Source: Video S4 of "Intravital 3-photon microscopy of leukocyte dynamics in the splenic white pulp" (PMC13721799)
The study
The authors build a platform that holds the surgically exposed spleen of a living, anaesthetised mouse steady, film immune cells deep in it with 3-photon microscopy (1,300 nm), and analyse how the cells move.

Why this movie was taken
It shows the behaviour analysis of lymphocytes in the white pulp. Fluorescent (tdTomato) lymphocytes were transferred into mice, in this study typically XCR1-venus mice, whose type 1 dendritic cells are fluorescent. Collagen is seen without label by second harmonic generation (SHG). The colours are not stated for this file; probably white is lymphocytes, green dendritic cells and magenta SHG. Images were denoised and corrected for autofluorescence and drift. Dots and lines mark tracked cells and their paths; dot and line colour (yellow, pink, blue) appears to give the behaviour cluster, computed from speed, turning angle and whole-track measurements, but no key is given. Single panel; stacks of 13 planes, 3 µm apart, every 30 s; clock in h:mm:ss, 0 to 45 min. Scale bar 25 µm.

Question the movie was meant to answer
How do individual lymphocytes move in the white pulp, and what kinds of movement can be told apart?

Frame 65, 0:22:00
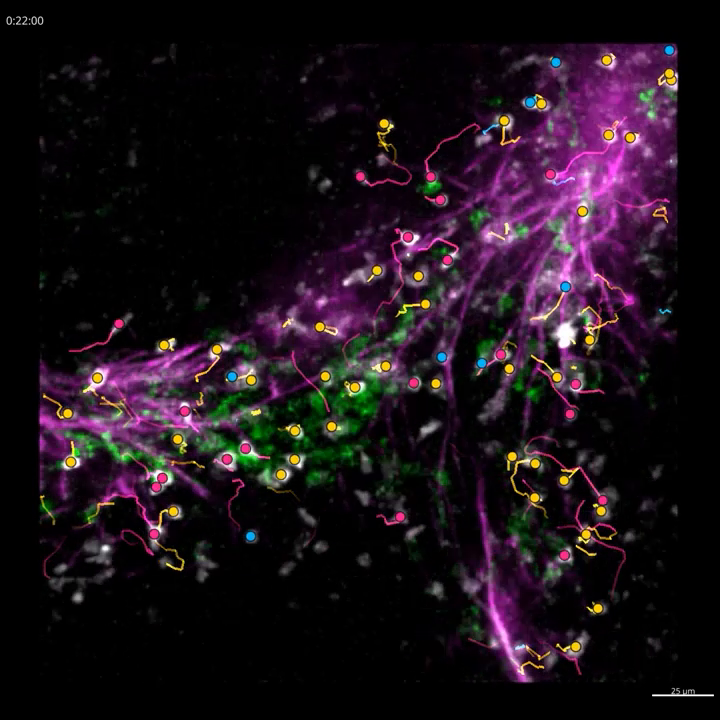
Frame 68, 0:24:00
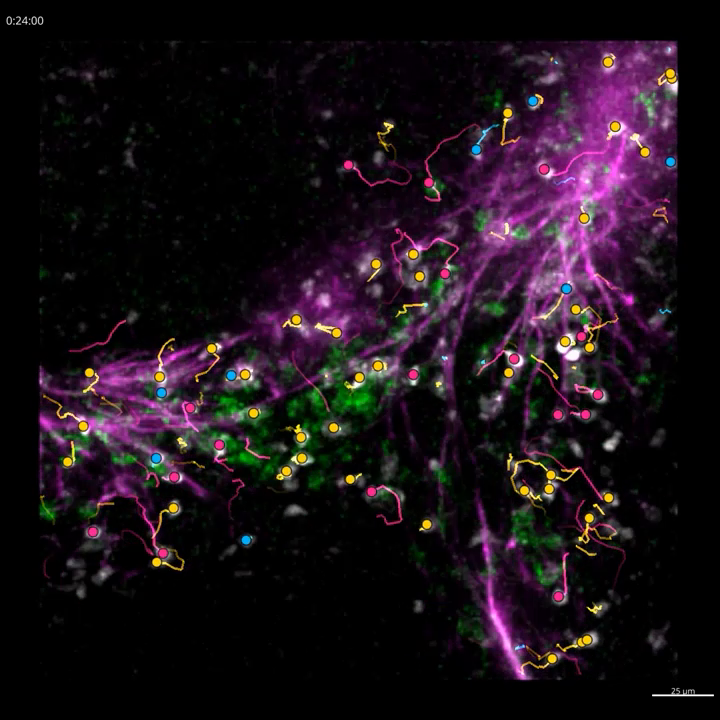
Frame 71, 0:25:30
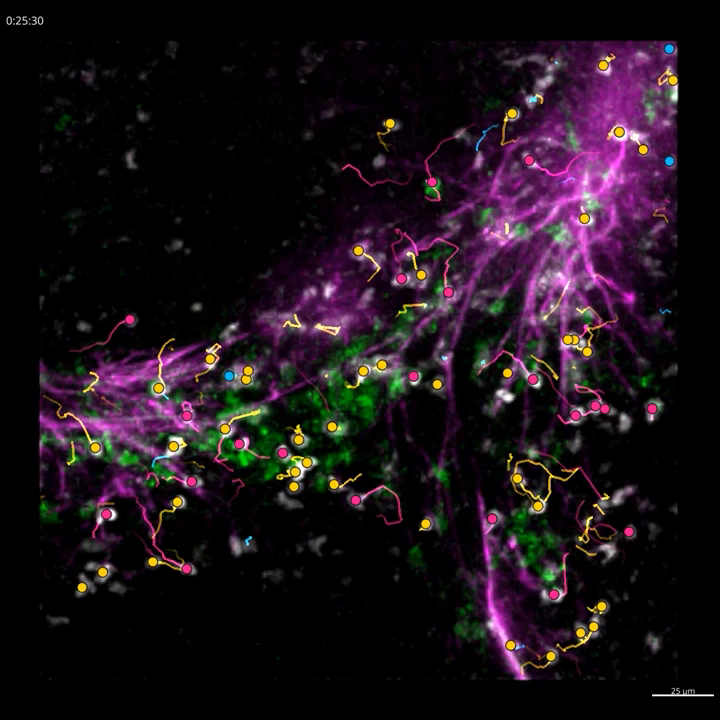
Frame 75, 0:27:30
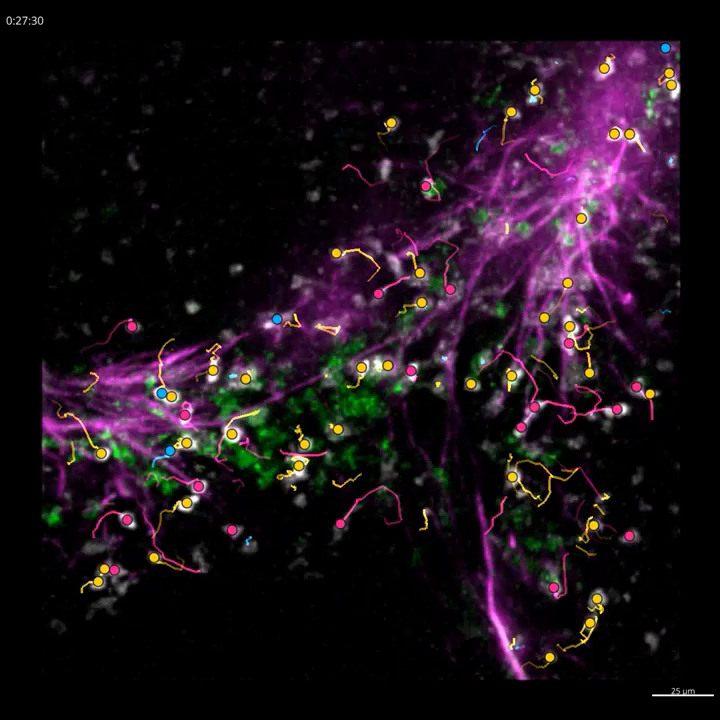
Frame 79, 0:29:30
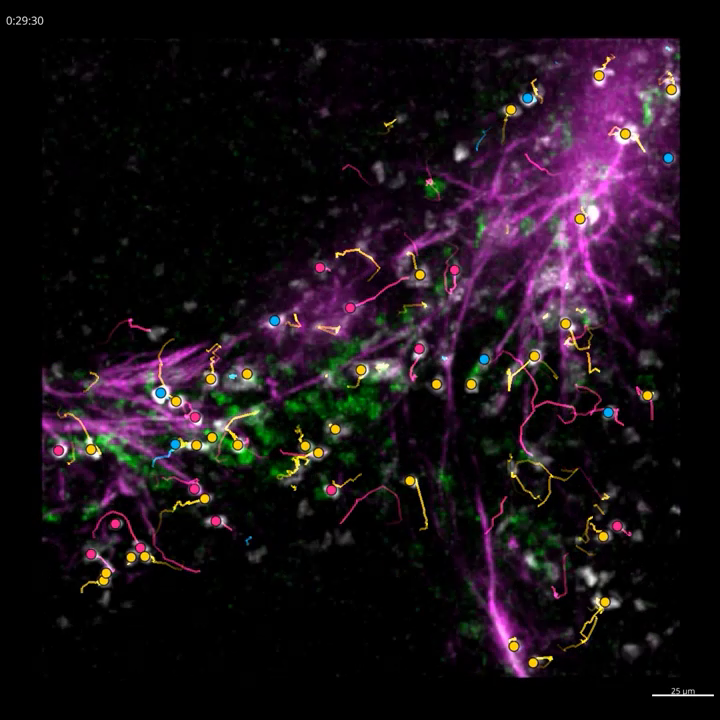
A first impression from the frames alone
A mobile lymphocyte docks beside a sessile one and the two stay together for about 20 minutes. Seen: a crawling-class lymphocyte comes down from the upper edge of the bundle between about 0:22:00 and 0:24:30. It reaches a bright cell marked sessile and stops. In nearly every later sampled frame both marks lie about 5-7 µm apart, through 0:45:00, and the pair shifts together by only about 6 µm. Both marks are briefly superimposed near 0:27:00. Most other encounters in this movie break up within minutes, so this is the longest association whose formation can be watched. The notes followed the sessile cells but not this arrival. Inference: it could be a stable lymphocyte-lymphocyte conjugate, two cells held by the same unlabelled presenting cell, or two cells lodged in one stromal niche. The partners behave alike after docking yet carry different classes, so whole-track classification would hide the arrest event.

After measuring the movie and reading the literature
Two spleen lymphocytes stay adjacent, but not unusually
Two immune cells in a living mouse spleen do lie side by side in projection for about 18 minutes, but a dot-free copy of the same recording shows no bright resting cell waiting there, the tracker's marks are ambiguous where the two meet, and one such pair among the tracked cells is what chance could give.

Depth, contact and cell subset cannot be tested in these projected movies, so adhesion between the two cells remains untested. What can be tested does not support the docking story, though it does confirm the togetherness of this one pair.

Marks. The blue and yellow marks lie 4-10 µm apart, about one cell diameter, in 36 of 36 frames from 75 to 110. The run of 17.5 min is the longest of 7 found among the drawn dots. An incoming yellow-marked cell does slow down there.

Without dots. Video S2 (mmc3) is the same field without marks, and its left panel is the unprocessed recording. No bright cell waits at the site. A dim object comes down, brightens where it stops, elongates, and within about two minutes appears as two adjoining blobs, one larger. In Video S4 the blue mark first sits on weak signal, vanishes for three frames while a single blob carries yellow, then returns on that blob while yellow takes the newly visible neighbour. Which cell arrived cannot be decided. The tracker searches 20 µm for 10 µm cells, so an exchange is easy; that it happened is inference. Two measurements speak the other way: the first blue mark lies within 1 µm of its later position, and a small bright spot precedes the incoming cell in one frame of the corrected panel. A dim, out-of-focus cell may therefore have been present already.

Is it special? Random shifts of 67 longer tracks gave at least one pair as close and as lasting in 43-55 of 100 runs; one was observed. Displacements are not correlated above chance, and dendritic-cell signal is not raised. Automatic pairing found neighbours lasting at least 12 min in 3 of 3 independent panels, but at least 17 min in 2 of 3: none in the other white-pulp panel, two in a lymph node, four in the authors' 'cells stopping' example. One event has little power against chance.

Best reading: slow lymphocytes lying close in a crowded zone, first unresolved in projection, with ambiguous tracking (about 0.65). A shared unlabelled niche or a conjugate remain possible. Division is unlikely: total signal rises and the blobs are unequal.

The passages and figure read in the paper do not mention pairs; Figures 1, 2 and 4 were not viewed. The blue class is 'Sessile' on the video card but 'Scanning' in Figure 3. No other paper was opened; related aggregates and T cell-dendritic cell conjugates were seen as abstracts only. Low interest.

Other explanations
1. Stable lymphocyte-lymphocyte conjugate (~0.10). For: contact-range 2D separation in 36 of 36 frames. Against: co-movement not above chance, separation opens to 9-10 µm at 98-100 and 108-109, chance level of such pairs; polyclonal transferred cells, no antigen described.
2. Both held by one cell or niche (~0.15). XCR1 dendritic cells: green medians 6.7 (blue cell) and 4.4 (yellow) versus 6.6 for other slow cells and 9.5 at random points, so no enrichment. Unlabelled stromal or other presenting cells: untested.
3. Cell division (~0.04). For: one-to-two sequence at frames 73-77. Against: unequal blobs and signal not conserved, and the cell migrated 2-3 min before; mitotic rounding lasts longer (established knowledge).
4. Laser-induced stopping, shown by the authors in Video S6 (~0.03). Against: other cells nearby keep moving.
5. Autofluorescent resident object (~0.03). Against: not bright there before and in the lymphocyte channel. For: green exceeds red round the blue cell late (frames 103-109), which an overlapping dendritic cell also explains.

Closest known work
Only the source paper, PMC13721799, was opened (passages): no pairing reported. No other paper was opened, so novelty against the literature is not established. Seen only as search abstracts: PMC6143661, activated T cells aggregate through LFA-1/ICAM-1 in tumours (same: lymphocytes adhering; differs: activated, tumour, clusters). PMC6682365, CD4 T cells in stable conjugates with antigen-pulsed dendritic cells (differs: partner and antigen). PMC6743022, synapse-like arrest versus kinapse contacts in reactive nodes. PMC3310707, model of how the reticular network affects whether two cells meet. PMC6049032, database of leukocyte tracks that notes tracking limits in intravital movies. Left as new: nothing claimed.

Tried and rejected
Co-movement as evidence of adhesion: not above other pairs. Shared XCR1 dendritic cell: green not enriched. Division: signal not conserved, blobs unequal. Drift: residual about 1 µm after frame 75, too small for the 5-6 µm shifts. Clock insets in mmc3 failed (crop missed the clock), so its timing relies on sheet clocks; the original panel runs about 1 min ahead of the corrected one. SHG scale registration failed with an error. Caveats: random shifts do not fully preserve tissue architecture; in a check the observed run (21.5 min) includes interpolated frames before 75; blob pairing not hand-checked; detector lost overlapped marks in 73-74; colour values are display values, partly saturated.

